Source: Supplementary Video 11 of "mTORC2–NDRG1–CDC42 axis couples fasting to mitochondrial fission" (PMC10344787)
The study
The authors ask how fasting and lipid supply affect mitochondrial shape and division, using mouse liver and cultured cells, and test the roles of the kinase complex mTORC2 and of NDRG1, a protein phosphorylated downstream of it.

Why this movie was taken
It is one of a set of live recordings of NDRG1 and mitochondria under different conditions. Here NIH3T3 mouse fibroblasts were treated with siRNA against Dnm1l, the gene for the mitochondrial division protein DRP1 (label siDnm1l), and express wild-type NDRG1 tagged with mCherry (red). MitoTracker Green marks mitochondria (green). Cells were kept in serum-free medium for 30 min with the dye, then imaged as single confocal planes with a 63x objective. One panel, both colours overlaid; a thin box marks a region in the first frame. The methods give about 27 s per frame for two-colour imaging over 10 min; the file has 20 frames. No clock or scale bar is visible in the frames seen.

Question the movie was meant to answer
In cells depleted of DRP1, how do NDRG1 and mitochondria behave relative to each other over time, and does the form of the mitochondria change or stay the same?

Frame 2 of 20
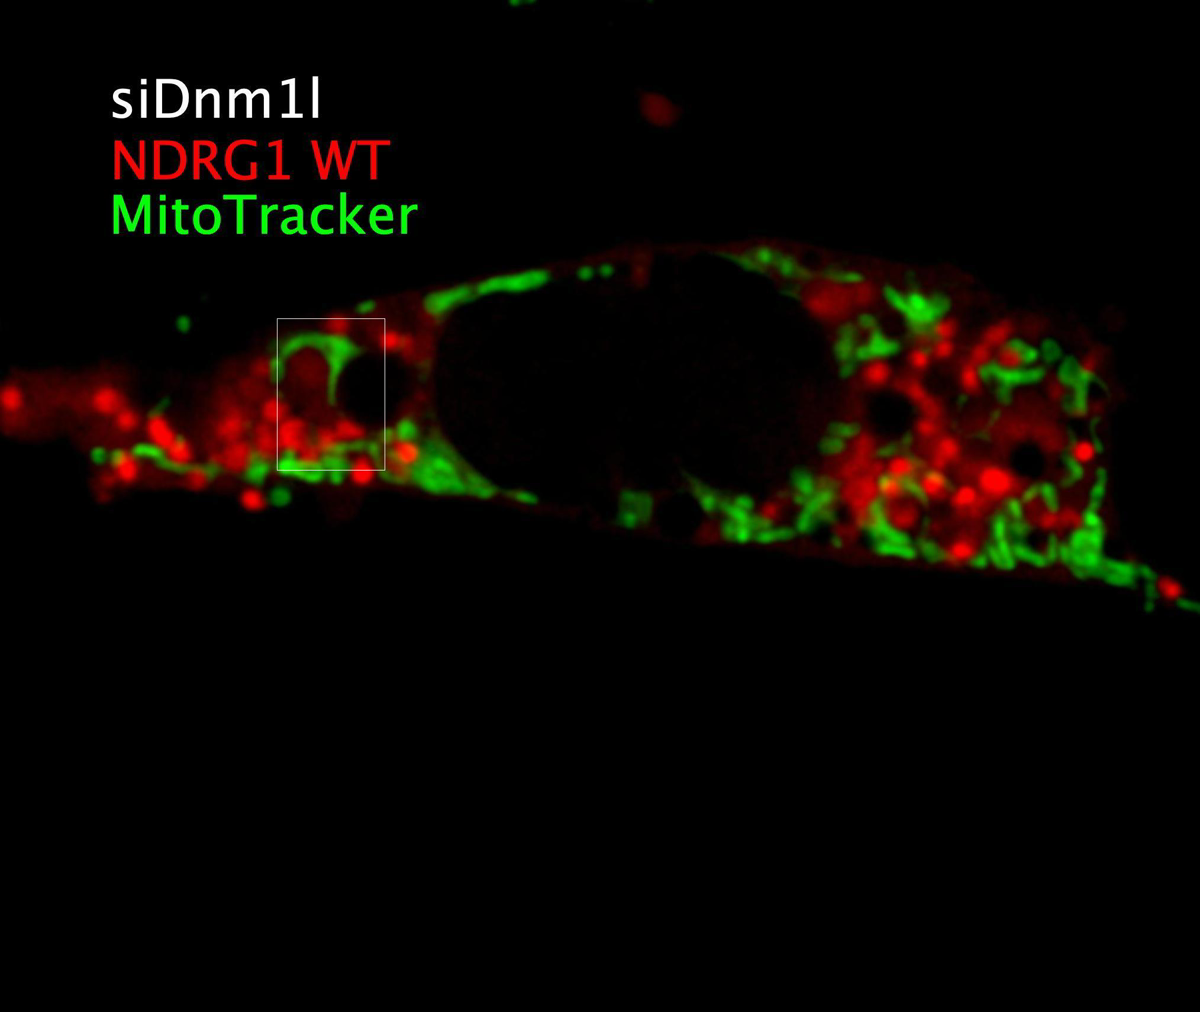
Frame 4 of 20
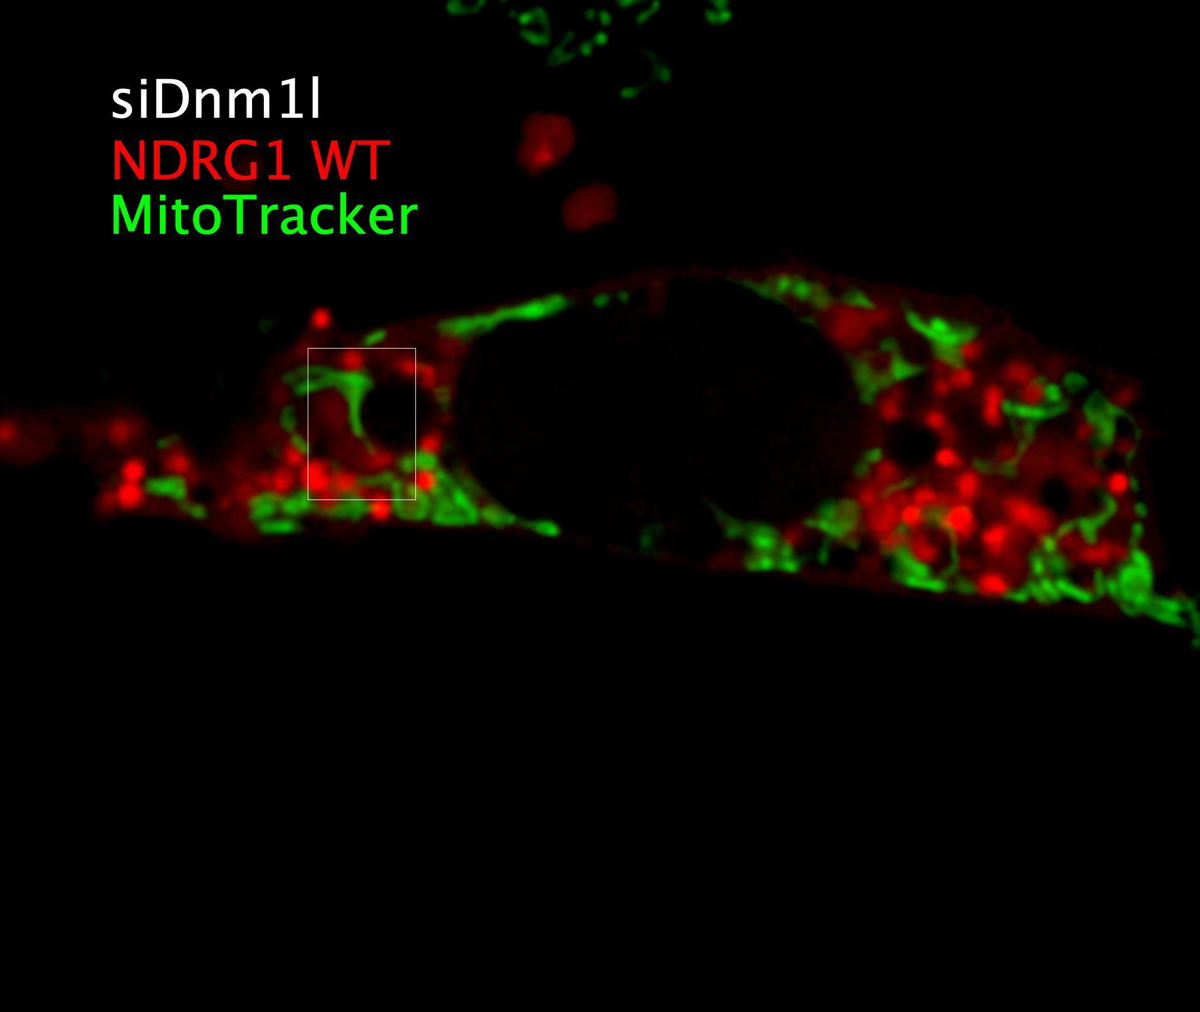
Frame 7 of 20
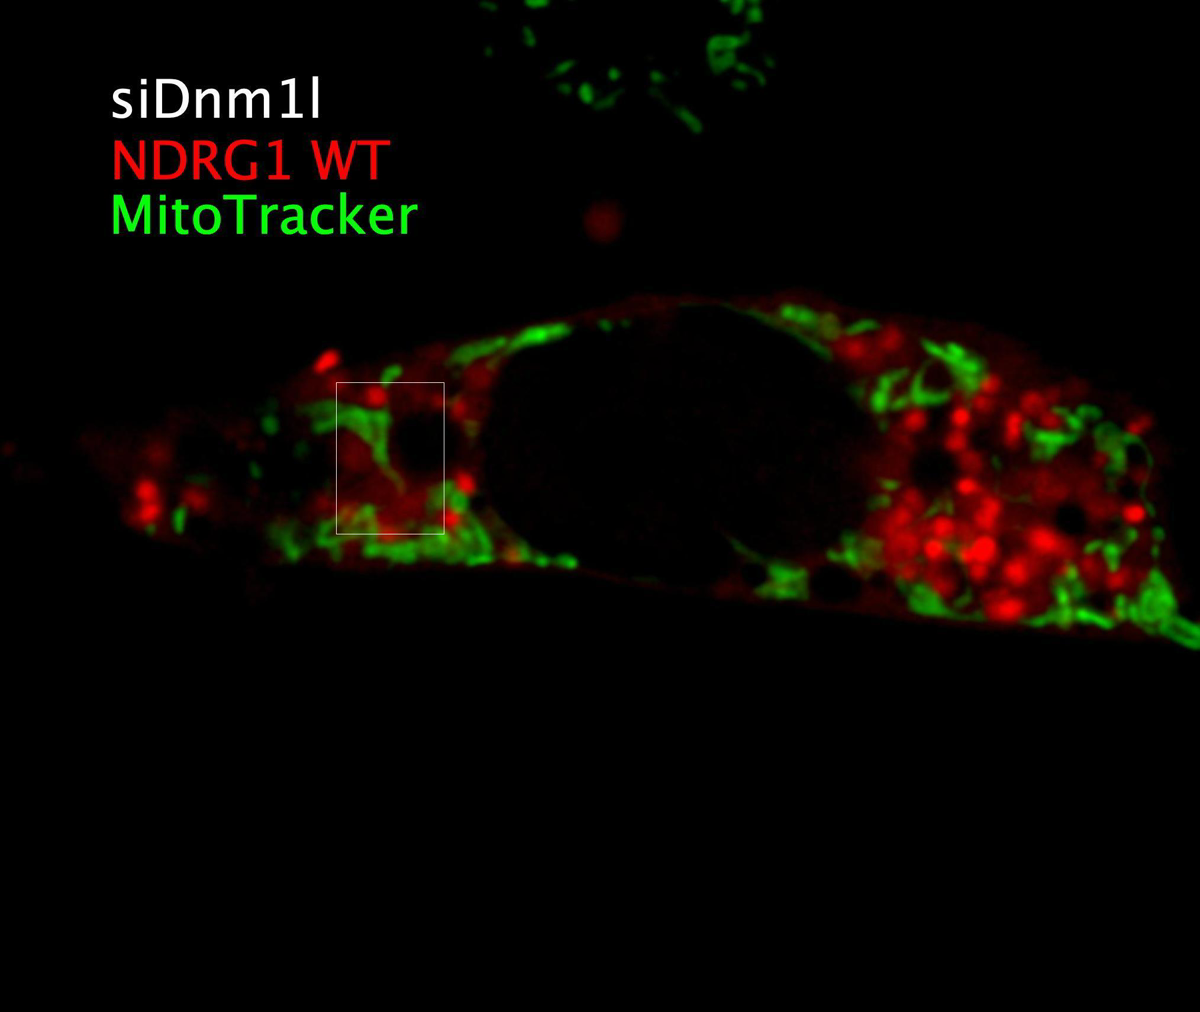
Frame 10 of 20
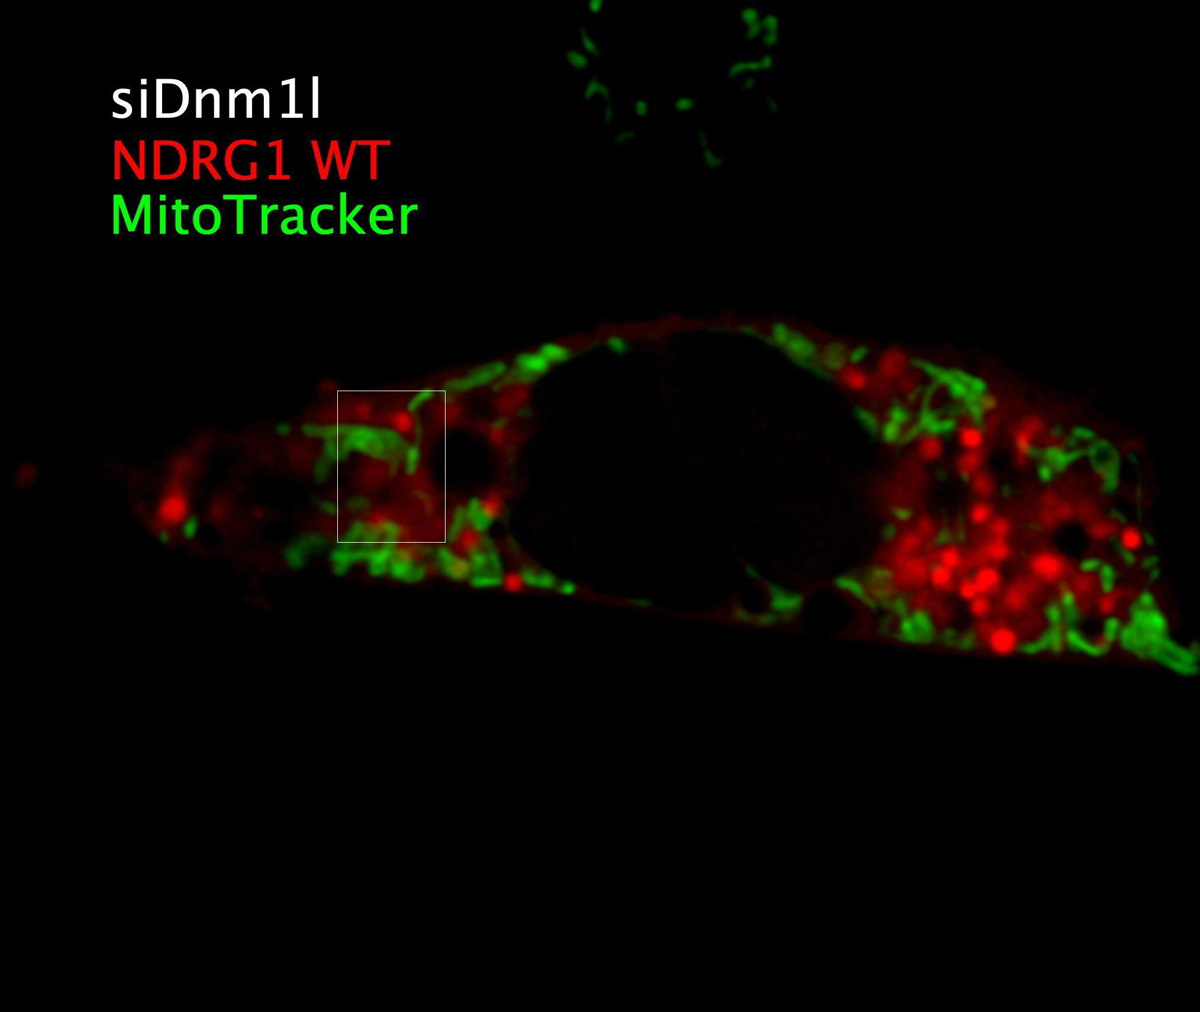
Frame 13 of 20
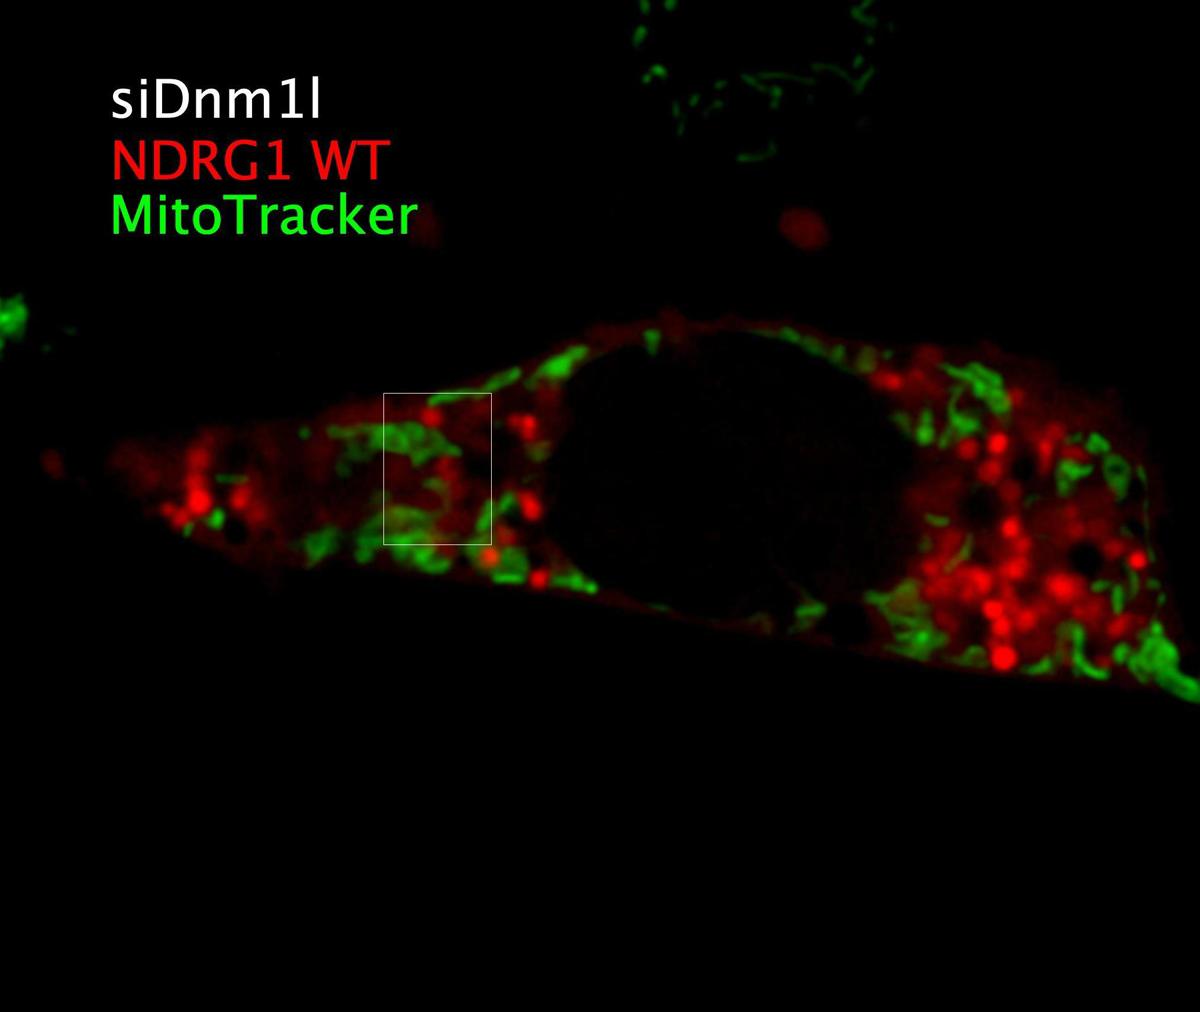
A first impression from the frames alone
Mitochondria seem to wrap dim, large NDRG1 bodies, while small bright NDRG1 bodies only touch them. Seen: the arch sits over a dim NDRG1 area. In about frames 2-5 a mitochondrial loop outlines another dim NDRG1 area at the lower flank, and late in the movie a third mitochondrion outlines a dim NDRG1 body. I saw no bright, compact NDRG1 body with a full mitochondrial outline; those lie beside tubules or at their ends. Inference: the two NDRG1 populations may be different compartments, and the dim one may be held in a mitochondrial cup or may simply be cytosolic NDRG1 trapped in a mitochondrial loop. The notes treat these as separate scenes; the shared selectivity is the possible new point. With division limited, excess mitochondrial membrane could curl around neighbours.

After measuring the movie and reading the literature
Curled mitochondria do not reserve dim NDRG1 bodies
Mitochondria in this DRP1-depleted cell do curl around patches containing NDRG1, but the most fully enclosed body is a bright one, and the few half-enclosed bodies do not establish that dim ones are chosen.

Tests that would settle this could not be run: there are no organelle markers, no z-stacks and no second DRP1-depleted, NDRG1-expressing movie. What follows concerns one cell plus four comparison movies.

The first reader proposed that mitochondria wrap large, dim NDRG1 bodies and only touch small, bright ones. All three scenes exist, but only one of three clearly contains a dim, wider body: the boxed arch, where a body about 2.5 times brighter than its surroundings lies under a mitochondrion covering up to 230 degrees. The same mitochondrion borders a dark vacuole. The flank body is mid-bright and mostly compact. The late ring is very faint and, apart from a small core spot, encloses signal no brighter than the cytoplasm outside.

The absolute form of the claim fails. One of 55 bright body tracks is outlined for most of frames 2-10, by 340-360 degrees in six of six frames measured by hand. Several tubules may make that outline.

A weaker preference is not established, though some counts lean towards it. Among 191 tracks, coverage did not follow brightness (rho -0.012) or size (rho -0.023). Yet 7 of 109 dim tracks and 1 of 55 bright ones were half-enclosed in most frames, and dim bodies exceeded chance coverage while bright ones did not. Among large tracks it was 1 of 11 against 0 of 8. In the comparison movies mean coverage rose weakly with brightness in all four, but half-enclosed tracks were commoner among dim bodies in the Ser336Ala movie (11 of 131 against 1 of 131) and about even in the siCon and siRictor ones. Any lean is therefore not tied to DRP1 loss. The automatic score can miss partial cups, including the arch in its track list.

The most likely account, untested as to cause, is that curved mitochondria bend round whatever is near, while packed bright bodies leave little room for mitochondria between them. DRP1 depletion without tagged NDRG1 already shows hooks and rings by eye. A single plane cannot separate a cup from a ring, or a dim body from a bright one out of focus.

The source paper prints the arch in Fig. 5a but reads its tail as a division event; Figs 5, 6c and Extended Data 8 and 9, and the passages searched, do not discuss wrapping. Engulfment of lysosomes by mitochondria, increased by DRP1 depletion, is already published (PMC10336010). Only the selectivity would be new, and it is not supported.

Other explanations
Tests the claim needs that cannot be run: organelle markers, z-stacks and a second siDnm1l + NDRG1 cell.
1) Two NDRG1 compartments with the dim one selectively cupped: about 8%. For: the arch body is about 2.5 times its surroundings; half-turn leans 7/109 v 1/55 here and 11/131 v 1/131 in video 9. Against: the enclosed bright body, track rho -0.012, the mid-bright flank body, no lean in videos 10 and 12. The video 9 lean would not depend on DRP1 depletion.
2) Dim bodies are bright bodies out of focus: about 30% for the arch body, compatible with the best explanation. For: single planes; the enclosed bright body itself swings from 244 to 155 between frames 4 and 5. Against: the arch body stays at 74-89 for six frames.
3) Cytosolic NDRG1 inside a loop: likely for most of the late ring, unlikely for the arch body, a local maximum.
4) Stress-type ring mitochondria: about 10% as a contributor; no stress or potential measure here.

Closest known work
Nearest: PMC10336010 (opened): megamitochondria engulf lysosomes in hypoxia, and DRP1 depletion increases this even in normoxia. Same: limited division, a mitochondrion round another organelle. Different: marked lysosomes; here bodies are unidentified. Left as new: only a preference for dim NDRG1 bodies, which is not established. PMC4247758 (opened): ring or cup mitochondrial spheroids under stress, mitofusin-dependent; no NDRG1. PMC1952073 (opened): NDRG1 mainly cytoplasmic plus 30-300 nm vesicles linked to Rab4a recycling; no mitochondrial wrapping in the passages read. PMC5762872 (listing only): uncoupled mitochondria become indented spheroids that look like rings. PMC10344787: source paper (opened).

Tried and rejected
The first wrap run gave no output, was rerun at half size, then with white box lines removed. The other movies were first scored with box lines in, then again without them and by track. Detection counts are pseudoreplicated, so track counts replace them as the main evidence. My earlier statement that control movies simply run the other way was too strong: true for mean coverage, not for half-turn tracks. Treating the three scenes as one class was rejected on brightness profiles.

